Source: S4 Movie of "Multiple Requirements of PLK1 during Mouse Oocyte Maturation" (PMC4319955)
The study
The authors block PLK1 with the small-molecule inhibitor BI2536 in mouse oocytes, which have no centrioles, and use live imaging to test what the kinase does during meiotic maturation.

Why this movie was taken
To follow chromosomes and kinetochores in detail through meiosis I. Two oocytes are shown side by side: DMSO control (left) and 100 nM BI2536 (right). Green is EGFP-CENP-C (kinetochores), red is H2B-mCherry (chromosomes); the spindle is not labelled. White lines are kinetochore tracks over 5 timepoints. Each frame is a maximum intensity z-projection of a confocal volume kept centred on the chromosomes. The clock (hh:mm:ss) runs from about -2:20 to 3:33 (control) and -2:22 to 3:35 (BI2536), roughly 1.5 min per frame. The caption says time after nuclear envelope breakdown, but the negative values suggest that zero is a later reference point; this is unsure. Scale bar 10 µm.

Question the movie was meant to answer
How do chromosomes and their kinetochores move and arrange themselves over time during meiosis I, and does this differ when PLK1 is inhibited?

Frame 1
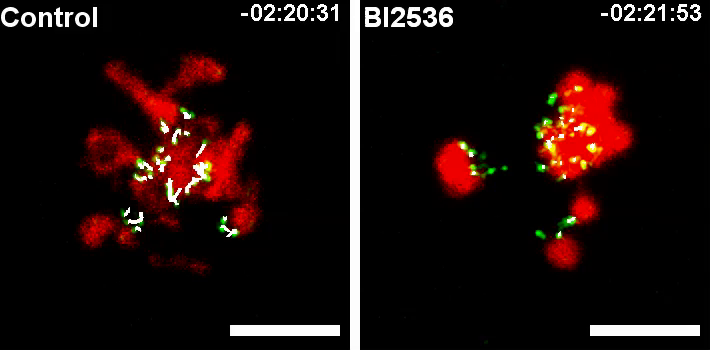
The mouse oocyte is preparing to separate homologous chromosomes in meiosis I. It carries 20 bivalents, each a pair of homologues held together by crossovers and cohesin, and the two sister kinetochores of a homologue normally act as one unit. Without centrioles, microtubule-organising centres and chromatin-driven nucleation build the spindle. Kinetochores then capture microtubules, and the bivalents biorient and align before anaphase. In other work PLK1 supports organising-centre fragmentation and timely bipolar spindle assembly (PMC4501430), as well as stable attachments and activation of the anaphase-promoting complex, so BI2536 tests which of these steps fail.

Neither oocyte has an aligned plate. In the control, H2B marks elongated chromosome arms splaying outward while most CENP-C foci lie nearer the middle, an arrangement suggesting early prometaphase on a forming spindle. Its longer kinetochore tracks show active movement, probably microtubule-driven, though the spindle is unlabelled.

In the inhibited oocyte, the chromatin sits in one large clump and several separate rounded masses, with individual bivalents hard to resolve. Many kinetochores face the space between the masses, some projecting beyond the chromatin. Their tracks are mostly dots, but a track with little history says nothing yet about speed. The clumping could mean slow individualisation without PLK1 activity or simply an earlier stage, since the clock's zero is uncertain.

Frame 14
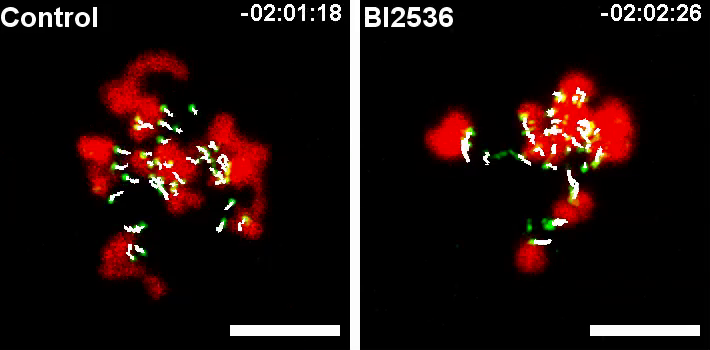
Both oocytes are still in a prometaphase-like state, rearranging bivalents without forming a plate. In the control, the chromosomes are probably condensing and being drawn apart as the spindle grows: the long splayed arms bend and thicken, the central CENP-C cluster loosens, and a gap opens between the right-hand and central chromosomes. Most kinetochores still lie on the inner side of their chromosomes. Their tracks are short and point in varied directions, so there is local movement but no shared axis yet.

In the inhibited oocyte, the first chromosome body frees itself from the large clump. It emerges from the lower edge of the clump and moves down to overlap the small outlying body there, its kinetochore trailing on the clump-facing side. Its arms therefore lead, as if pushed outward rather than pulled by the centromere. The rest of the clump loosens into lobes and the left mass stays apart, with CENP-C foci strung between the two. Kinetochores clearly move without PLK1 activity, yet individualisation is slow. In other work, PLK1-inhibited oocytes first build a one-sided, monopolar microtubule array that keeps chromosomes clumped at its outer ends (PMC4501430), which would fit here, though the spindle is unseen.

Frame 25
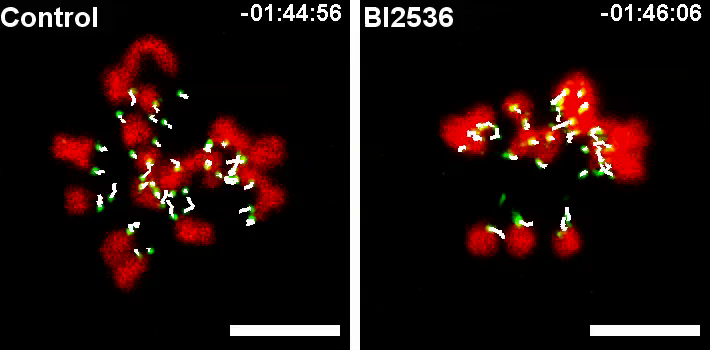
Both oocytes are spreading their chromosomes around the outside of a shared central region, and neither is yet forming a plate. In the control, clustered chromatin resolves into separate bodies as the left pair parts and the right cluster becomes lobed. Most CENP-C foci still face inward and their tracks stay short, so the spreading is gradual. In other work on mouse oocytes, the early spindle is an apolar ball with chromosomes moving over its surface (PMC12457643); that would fit here, though the spindle is unlabelled.

In the BI2536 oocyte, the two overlapping bodies below the clump part early, move away from the clump and line up with the third body in a row. Their kinetochores face the emptier centre, with faint, elongated CENP-C signal extending toward it. These may be centromeres stretched by inward microtubule pulling while the arms are pushed outward, but some of the faint signal has no visible link to a chromosome. The clump opens into an arc and the left mass, previously isolated, draws closer. Blocking PLK1 therefore spares movement and inward orientation, but the chromatin remains more compact and less resolved.

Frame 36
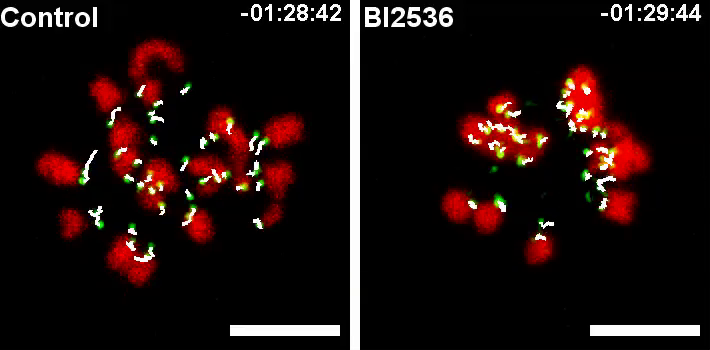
Control chromosomes are still individualising around the spindle region, while chromosomes without PLK1 activity are regrouping. In the control, a body separates from the upper-left chromatin and the leftmost chromosome moves outward. More CENP-C foci now stand apart on the inner side of their own chromosome. This looks like gradual loosening toward the ring-like prometaphase belt known from mouse oocytes (PMC12457643), but no belt or plate is established yet.

In the BI2536 oocyte, the left mass joins the neighbouring part of the arc, while a gap opens between this group and the right-hand clump. One rounded body buds from the clump, and the row of three breaks up as two move together toward the left group. The chromatin thus divides around an emptier centre. Faint CENP-C foci persist there, away from any chromatin. They could be the ends of stretched centromeres, or CENP-C no longer attached to a chromosome, so they are weak evidence for microtubule force.

Tracks restart during this interval, so their lengths are a poor measure of speed.

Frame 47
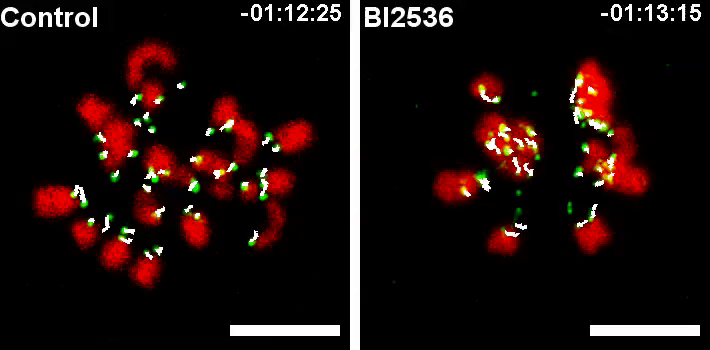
Control bivalents keep individualising in place, while without PLK1 activity the chromatin regroups around a clearer central corridor. In the control, the lower pair parts late in the interval and a body separates below the central cluster. CENP-C foci still sit mostly on the inner sides of peripheral chromosomes, with short tracks in mixed directions, so the bivalents still lack a shared alignment axis.

In the BI2536 oocyte, the left mass rounds up as a small body moves away from it. Its kinetochores sweep through the mass early, then make shorter movements, perhaps because the mass turns. Two lower-left bodies come to overlap, and a body leaves the right-hand clump, carrying inward-facing kinetochores.

Faint, elongated CENP-C signals now trail from the lower bodies into the corridor, supporting sustained centromere stretching, probably by microtubules. An isolated round focus higher up shows no such link, so stretching may not explain every chromatin-free focus. PLK1 inhibition thus leaves chromosomes mobile but clustered.

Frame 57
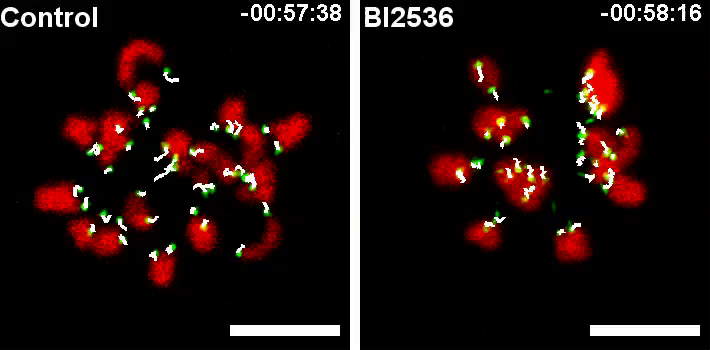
Without PLK1 activity, the left chromatin mass divides, but its chromosomes leave as a group rather than singly. Early on, its kinetochores take long, nearly parallel tracks. The lower half then pulls away carrying several CENP-C foci, while the upper half stays nearly still, and movement slows once a gap has opened. These tracks favour shared translation over the turning suggested earlier. Microtubules probably pull or push several bivalents that remain stuck together or tightly packed. The small body above lengthens slightly as foci at its opposite ends move apart, perhaps a bivalent coming under tension, though rotation in the projection could look similar. On the right, kinetochores still line the corridor-facing side, and faint CENP-C signals persist above the lower bodies.

In the control, a central chromosome shifts toward the right-hand cluster, its kinetochores making parallel tracks, and two lower-left bodies come to overlap. This widens the chromosome-poor area on the left, but most other kinetochores move only locally, and neither oocyte has formed a plate.

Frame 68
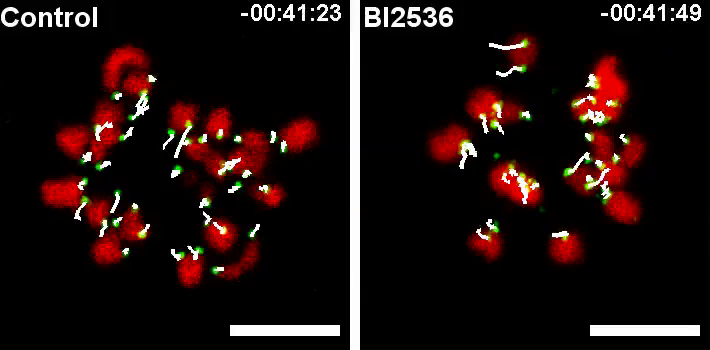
Control chromosomes are opening into a clearer ring, probably as spindle microtubules keep pushing their arms outward while the kinetochores stay engaged near the interior. Most CENP-C foci line the inner edge, and the lowest bivalent slides toward its curved neighbour with its two foci on parallel tracks. In the central group, two adjacent foci part: one moves outward with the upper chromosome while the other remains beside the open centre. They may be homologous kinetochores coming under tension, or belong to different bivalents; the projection cannot distinguish these.

Without PLK1 activity, the small upper body holds at first, then travels about 3–4 µm toward the right-hand clump. Its opposite foci take parallel tracks with little change in spacing, so this now looks like whole-bivalent transport rather than progressive stretching. The clump bulges inward and one of the kinetochores below it advances into the corridor, but most chromatin remains grouped. Neither oocyte has a plate.

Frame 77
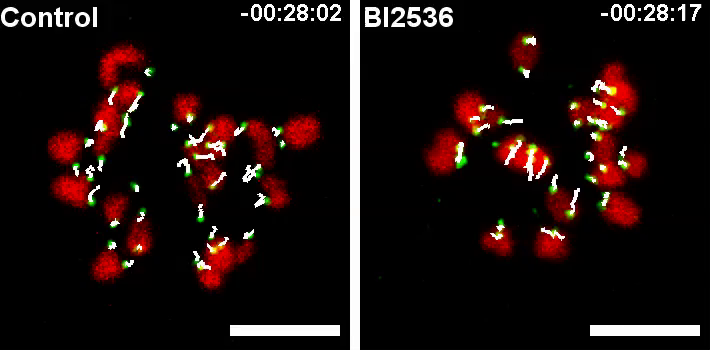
Without PLK1 activity, the chromatin is still being transported, and at least one bivalent-like body now escapes its cluster. A body with two CENP-C foci leaves the right-hand group, first entering the corridor and then turning toward the lower bodies. Its foci follow similar tracks but end farther apart, so it may be coming under tension, though rotation could also separate them. The elongated left-centre mass moves about 2 µm as a unit, its many kinetochores leaving parallel tracks, which supports shared transport of closely packed bivalents. The small upper body stops travelling, and its opposite foci spread slightly, reopening the possibility of stretching. These movements suggest that microtubule force can act on chromosomes despite the inhibitor.

In the control, the left-hand chromosomes shift inward together early, then slow. The lower curved bivalent folds in over its neighbour, while a gap opens within the right-hand cluster. Most kinetochores stay on inward-facing sides, but neither oocyte has a plate.

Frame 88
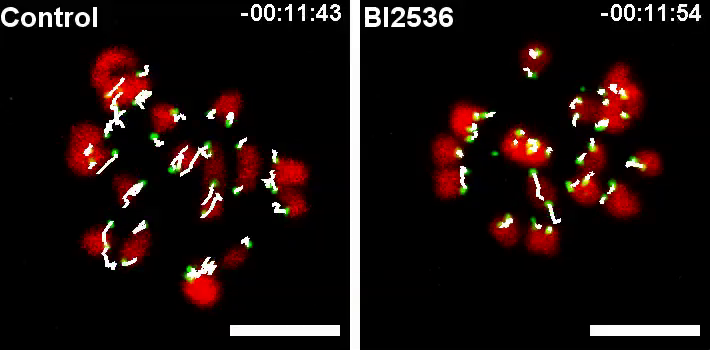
Control kinetochores begin to move along a shared diagonal axis, where earlier tracks pointed in mixed directions. This is probably the first sign that the spindle is elongating into a bipolar shape, although turning of the whole spindle could contribute. Left-side kinetochores take long, nearly parallel tracks as their chromosomes move upward, while the rightmost chromosome and the lowest cluster move downward. These opposing shifts are hard to explain by drift of the whole oocyte. In the centre, an elongated chromosome emerges with CENP-C foci near both ends, consistent with a bivalent stretched between homologous kinetochores, although overlapping bivalents could look similar.

Without PLK1 activity, the left mass resolves into two bodies with inward-facing kinetochores, and a small body moves away from the right-hand group. The bivalent-like body in the corridor first overlaps a lower body, then quickly returns upward by 2–3 µm with its foci leading and trailing, again suggesting microtubule transport. The large central mass nearly stops. The upper body's foci move closer together, so their earlier spreading was not sustained stretching. Its kinetochore tracks share no axis, and neither oocyte has a plate.

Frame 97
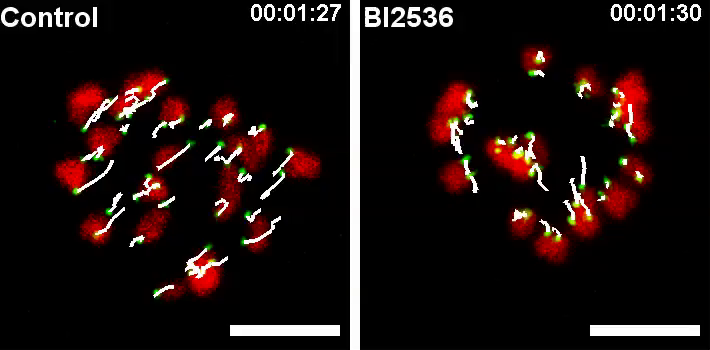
The bipolar axis of the control spindle is probably strengthening. Across the whole chromosome group, CENP-C foci leave parallel diagonal tracks, many 3–4 µm long, yet some travel up the axis and others down it. The leftmost focus moves outward while one in the centre goes the opposite way. Pole-directed microtubule forces could do this as homologous kinetochores are drawn apart, although the projection leaves most pairs uncertain. Such two-way movement along one line fits poorly with simple turning of the whole spindle. Crowded upper-left and left bivalents also separate, but they remain spread out, without a plate.

Without PLK1 activity, no clear spindle axis emerges. The bivalent-like corridor body joins the central mass, while another body's kinetochores descend to the lower group and a small upper body separates further from the right-hand clump. Left foci move up as some right-hand ones move down, largely around the rim, with kinetochores still facing the emptier interior. Movement thus persists, but organisation along a bipolar axis is probably delayed or blocked.

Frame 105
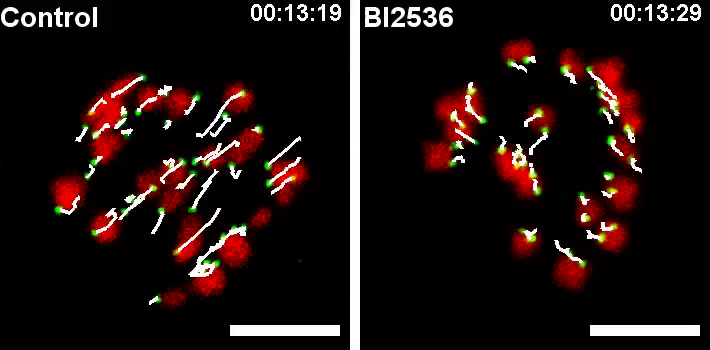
The control bivalents now shuttle along the diagonal axis, which strengthens the case for a bipolar spindle: kinetochores are probably alternating between the pulls of opposite poles before settling. The rightmost chromosome first moves outward, then reverses past its starting point with its CENP-C foci on parallel tracks. An upper-right one does the opposite, and an elongated body below the centre, slow at first, runs about 4–5 µm down the axis, its leading kinetochore travelling fastest late on. Another focus moves up the axis to the central group while the lower-left chromosome stays behind, so homologues of one bivalent may be parting, or different bivalents moving. The lowest cluster also separates. No plate has formed.

Without PLK1 activity, chromosomes still lack a shared axis. A body with two foci leaves the central mass, and the right-hand and lower chromatin loosens into more distinct bodies. Kinetochores still face the hollow interior, many moving along the rim. So individualisation is slowed rather than prevented, whereas bipolar organisation remains absent.

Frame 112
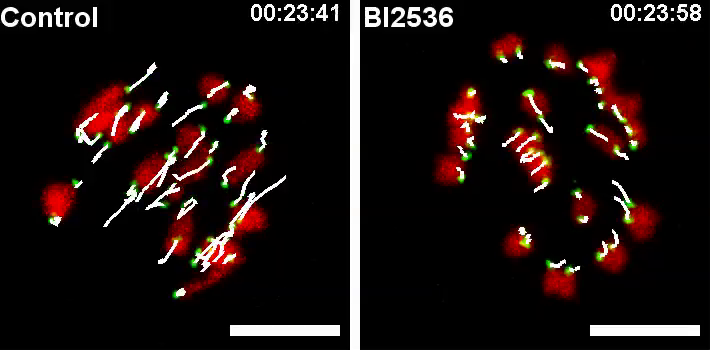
The control bivalents are now congressing: those near either end of the spindle axis travel inward, probably because both homologues are gaining attachments to opposite poles. The lower-left chromosome runs up the axis about 6 µm into the central group, and the rightmost one comes down about 5 µm to join the lower cluster. The chromatin begins to gather into a loose band across the axis, though the leftmost chromosome stays outside it. The lower-left chromosome follows its leading kinetochore, so the earlier gap was probably lag or stretch, not parting homologues. Elongated bodies right of and below the centre carry CENP-C foci near opposite ends, consistent with bioriented bivalents under tension.

Without PLK1 activity, the ring around a hollow interior persists. The central mass shifts 1–2 µm with parallel tracks, and an elongated body peels inward from the right-hand group. Several rim bodies still hold two foci side by side on their inner edge, suggesting that their homologues are not being pulled to opposite poles.

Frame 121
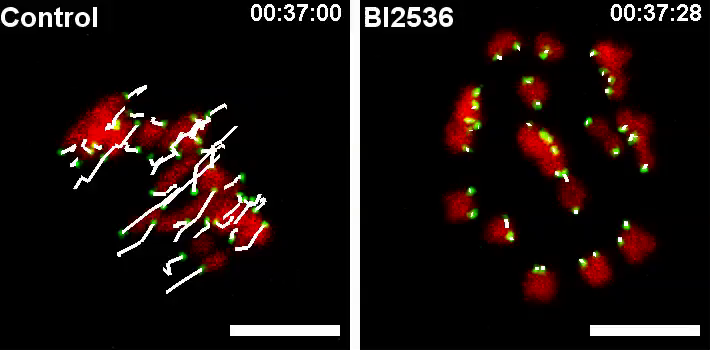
The control spindle is now gathering its bivalents toward its equator, forming a loose, uneven plate. The leftmost chromosome waits, then moves 4–5 µm up the axis and joins the upper-left group, and chromosomes at the other end also draw in. The chromatin condenses into a band across the axis, with many CENP-C foci along both flanks, as expected if homologous kinetochores face opposite poles. One lower bivalent stretches to about 6 µm, its leading focus running toward the lower-left pole, so tension probably builds before balance is reached. Long tracks at the end show that kinetochores are still far from settled.

Without PLK1 activity, the ring persists while its chromosomes continue to separate. A left body slides about 2 µm from its neighbour, and a gap opens within the right-hand chromatin. Rim bivalents mostly keep both kinetochores inward, which fits chromosomes sitting on the surface of a rounded microtubule mass that has not yet become bipolar; the inside looks empty only because microtubules are unlabelled. A few interior bodies have foci at opposite ends, so stretching may still be possible locally.

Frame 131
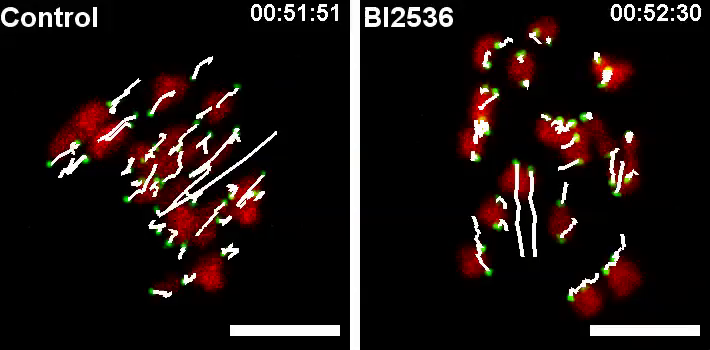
Without PLK1 activity, chromosomes can still be pulled fast and far, but both homologues seem to go the same way. The lowest rim body waits, then crosses about 10 µm into the hollow interior within roughly 10 minutes. Its two CENP-C foci lead side by side on parallel tracks and the chromatin trails, as expected if both kinetochores are drawn toward one side rather than opposite poles. This argues strongly against a general failure of microtubule engagement and points to poor biorientation. In other work, PLK1-inhibited oocytes pass through monopolar and asymmetric spindles (PMC4501430), which would favour such one-sided pulling. Other lower bodies drift outward, while a body with foci at opposite ends separates from the central mass.

The control kinetochores share one axis and most make shorter tracks by the end, so opposing forces are probably nearing balance. Excursions still occur: one chromosome stretches outward up the axis and retracts within minutes, and another leaves the upper-left group by several micrometres. The longest track, nearly 13 µm, may join different kinetochores. CENP-C foci flank many chromosomes, but the plate stays loose.

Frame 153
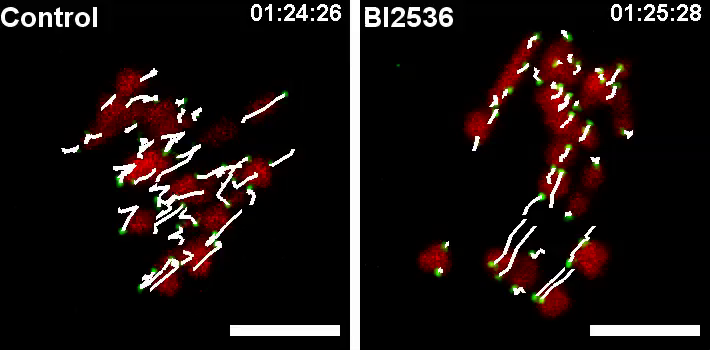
Without PLK1 activity, the hollow chromosome ring collapses inward, and the kinetochores begin to share an axis. The body that crossed the interior joins the central mass and the ring holds for some minutes. Then a right-hand body crosses inward about 4–5 µm, its CENP-C foci leading, and the chromatin draws into a crooked column. By the end, many kinetochores make parallel diagonal tracks, some moving up and others down. A partial bipolar axis is therefore probably forming late, though collective drift could add to the pattern. In other work, PLK1 inhibition likewise delays a symmetric bipolar spindle rather than preventing it (PMC4501430). Orientation remains faulty. One lower body runs 5–6 µm up the axis and then returns, both foci side by side throughout, suggesting that its homologues are pulled together. Several lower bodies stay outside the column.

The control keeps its loose plate under active tension. A left bivalent stretches beyond 6 µm and partly shortens, then an upper-right kinetochore runs outward about 4 µm. Balance is thus not yet stable, and neither oocyte shows anaphase.

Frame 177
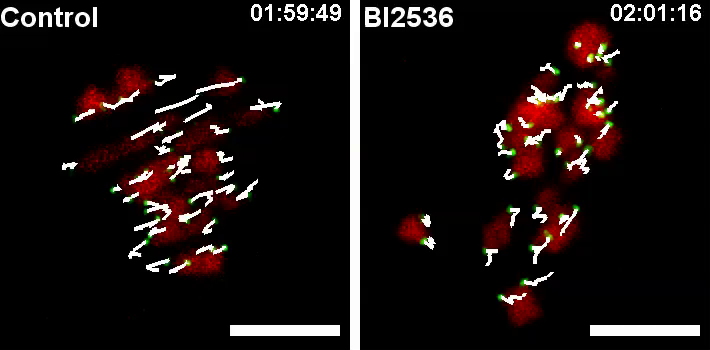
The control spindle holds its bivalents in a steadier plate, probably because most homologues are now pulled to opposite poles. The chromatin gathers into a narrower band, especially in its lower half, with CENP-C foci flanking it and tracks sharing one axis, which turns as a whole by 10–15 degrees. Stretched bivalents still show live tension. The upper-right kinetochore that had run outward is drawn back about 4 µm, while the left bivalent's outer kinetochore runs about 3 µm outward, then recoils within about 3 minutes and holds.

Without PLK1 activity, the partial axis does not mature. The parallel tracks fade into short, mixed movements, and the column splits into a compact upper cluster and scattered lower bodies, while a round body is displaced from the top. Yet a thin, two-lobed bivalent bridges the groups for over 10 minutes, its foci about 6 µm apart at opposite ends, and a lower body later adopts a similar arrangement. Opposing pull is therefore probably possible locally, while the outlying left body and the lowest body keep both foci on one side. Neither oocyte shows anaphase.

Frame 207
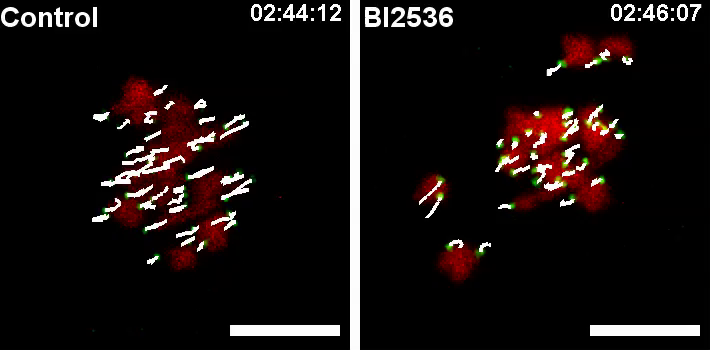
The control spindle brings its long-stretched left bivalent into the plate. The outer kinetochore stays extended until about 2:15, then retracts about 3 µm and stays in with the others. Most CENP-C tracks now lie parallel to one axis, some still long at the end, so the aligned bivalents probably oscillate under balanced opposing pull rather than rest.

Without PLK1 activity, most lower bodies rejoin the upper cluster, so the column's split was temporary. Inside the compact mass, short tracks increasingly favour a diagonal, suggesting that a weak axis returns. Thin bodies at its lower left point one kinetochore outward; one is drawn in by about 2:38 while another stays stretched, probably reflecting local opposing pull.

The displaced top body resolves into two, leaving four stranded bodies with kinetochores facing the mass. The left one moves about 3 µm toward it, both foci side by side, so attachment persists but biorientation probably fails. Neither oocyte shows anaphase.

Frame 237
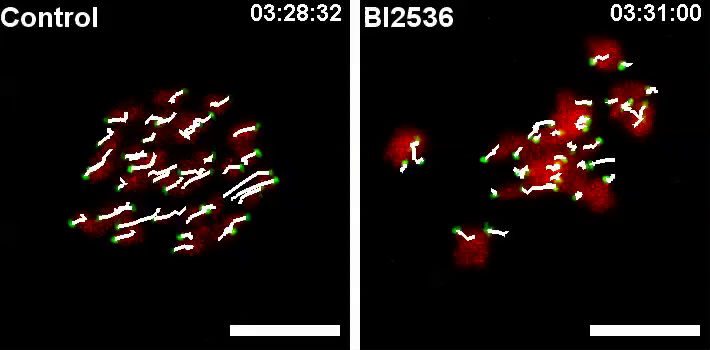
The control oocyte is probably entering anaphase I, with homologues starting to separate as arm cohesion is presumably cut, although one bivalent never rejoined the plate. By 2:59 this lower-left bivalent lies outside the plate, and it is still there at 3:27. One of its CENP-C foci faces the near pole and the other faces the plate, so it is probably bioriented but off-centre. Meanwhile the plate loosens into bivalents elongated along the axis, and kinetochores make only short, mixed movements at 3:21. Within seven minutes, CENP-C tracks lengthen along the shared axis, many left-side foci heading down-left and many right-side ones up-right, while chromatin breaks into smaller bodies with gaps between. Two clean sets have not formed, so vigorous stretching remains possible.

Without PLK1 activity, no such split occurs and chromosomes scatter further. A two-focus body leaves the central mass, travels about 8 µm and overlaps the stranded left body by 3:23. A right-hand group also detaches, and one upper body drops to join it. The lowest body keeps both kinetochores facing the mass. Microtubule transport probably persists, but faulty orientation, and perhaps weak anaphase-promoting complex activation, would leave homologues joined.

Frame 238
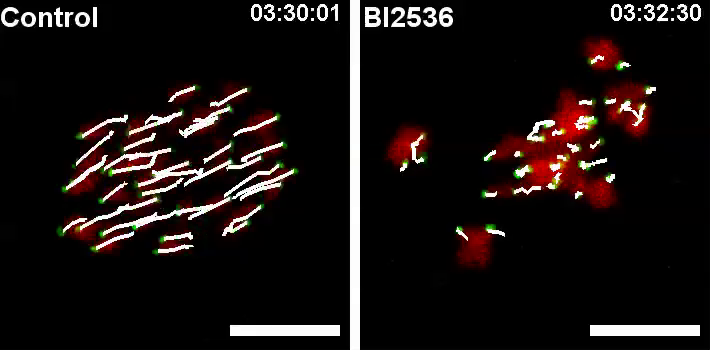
The control oocyte is now very probably in early anaphase I: with the cohesin along the arms presumably cut, microtubules draw the homologues toward opposite poles. Within 1.5 minutes, CENP-C foci across the chromosome group extend long, nearly parallel tracks, left-side ones running down-left and right-side ones up-right. Many outer kinetochores advance about 2 µm, and the whole group lengthens along the axis. This near-synchronous divergence makes the vigorous stretching left open earlier much less likely. At the lower edge, two neighbouring foci travel the same way together; at about 1.3 µm apart they more likely belong to two chromosomes than to one pair of sister kinetochores, which normally lie too close to resolve here. Many foci still lie in the interior, so two separate sets have not yet formed.

Without PLK1 activity, the chromosomes barely move. Kinetochore tracks stay short and mixed, and the outlying bodies remain away from the central mass. The oocyte therefore shows no anaphase at a comparable time, fitting persistent orientation faults, weak anaphase-promoting complex activation, or both.

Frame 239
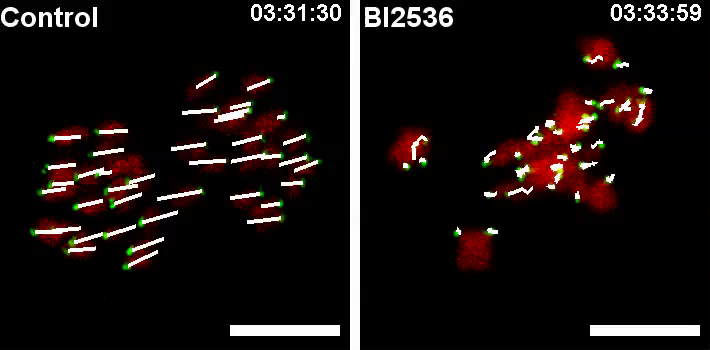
The control oocyte is in anaphase I: its homologues have come apart into two sets, so the arm cohesion holding the bivalents has presumably been cut by separase. Within 1.5 minutes the kinetochores that were still in the interior sort to one side or the other, and a gap of about 6 µm free of CENP-C foci opens between the sets. The outermost kinetochores of each set advance another 2–3 µm or so, with chromatin trailing toward the gap, as expected if microtubules pull at the centromeres. The tracks look shorter only because they restart here, so they do not show slowing. Each set carries close to 20 foci, about one per chromosome, as expected if the two sister kinetochores of each homologue move as a unit and the homologues divide evenly. No chromosome is clearly left behind, though the projection could hide one.

Without PLK1 activity, kinetochores only jitter, and the lowest body keeps both foci facing the central mass. This oocyte therefore remains in a prometaphase-like state, with no sign of homologue separation.

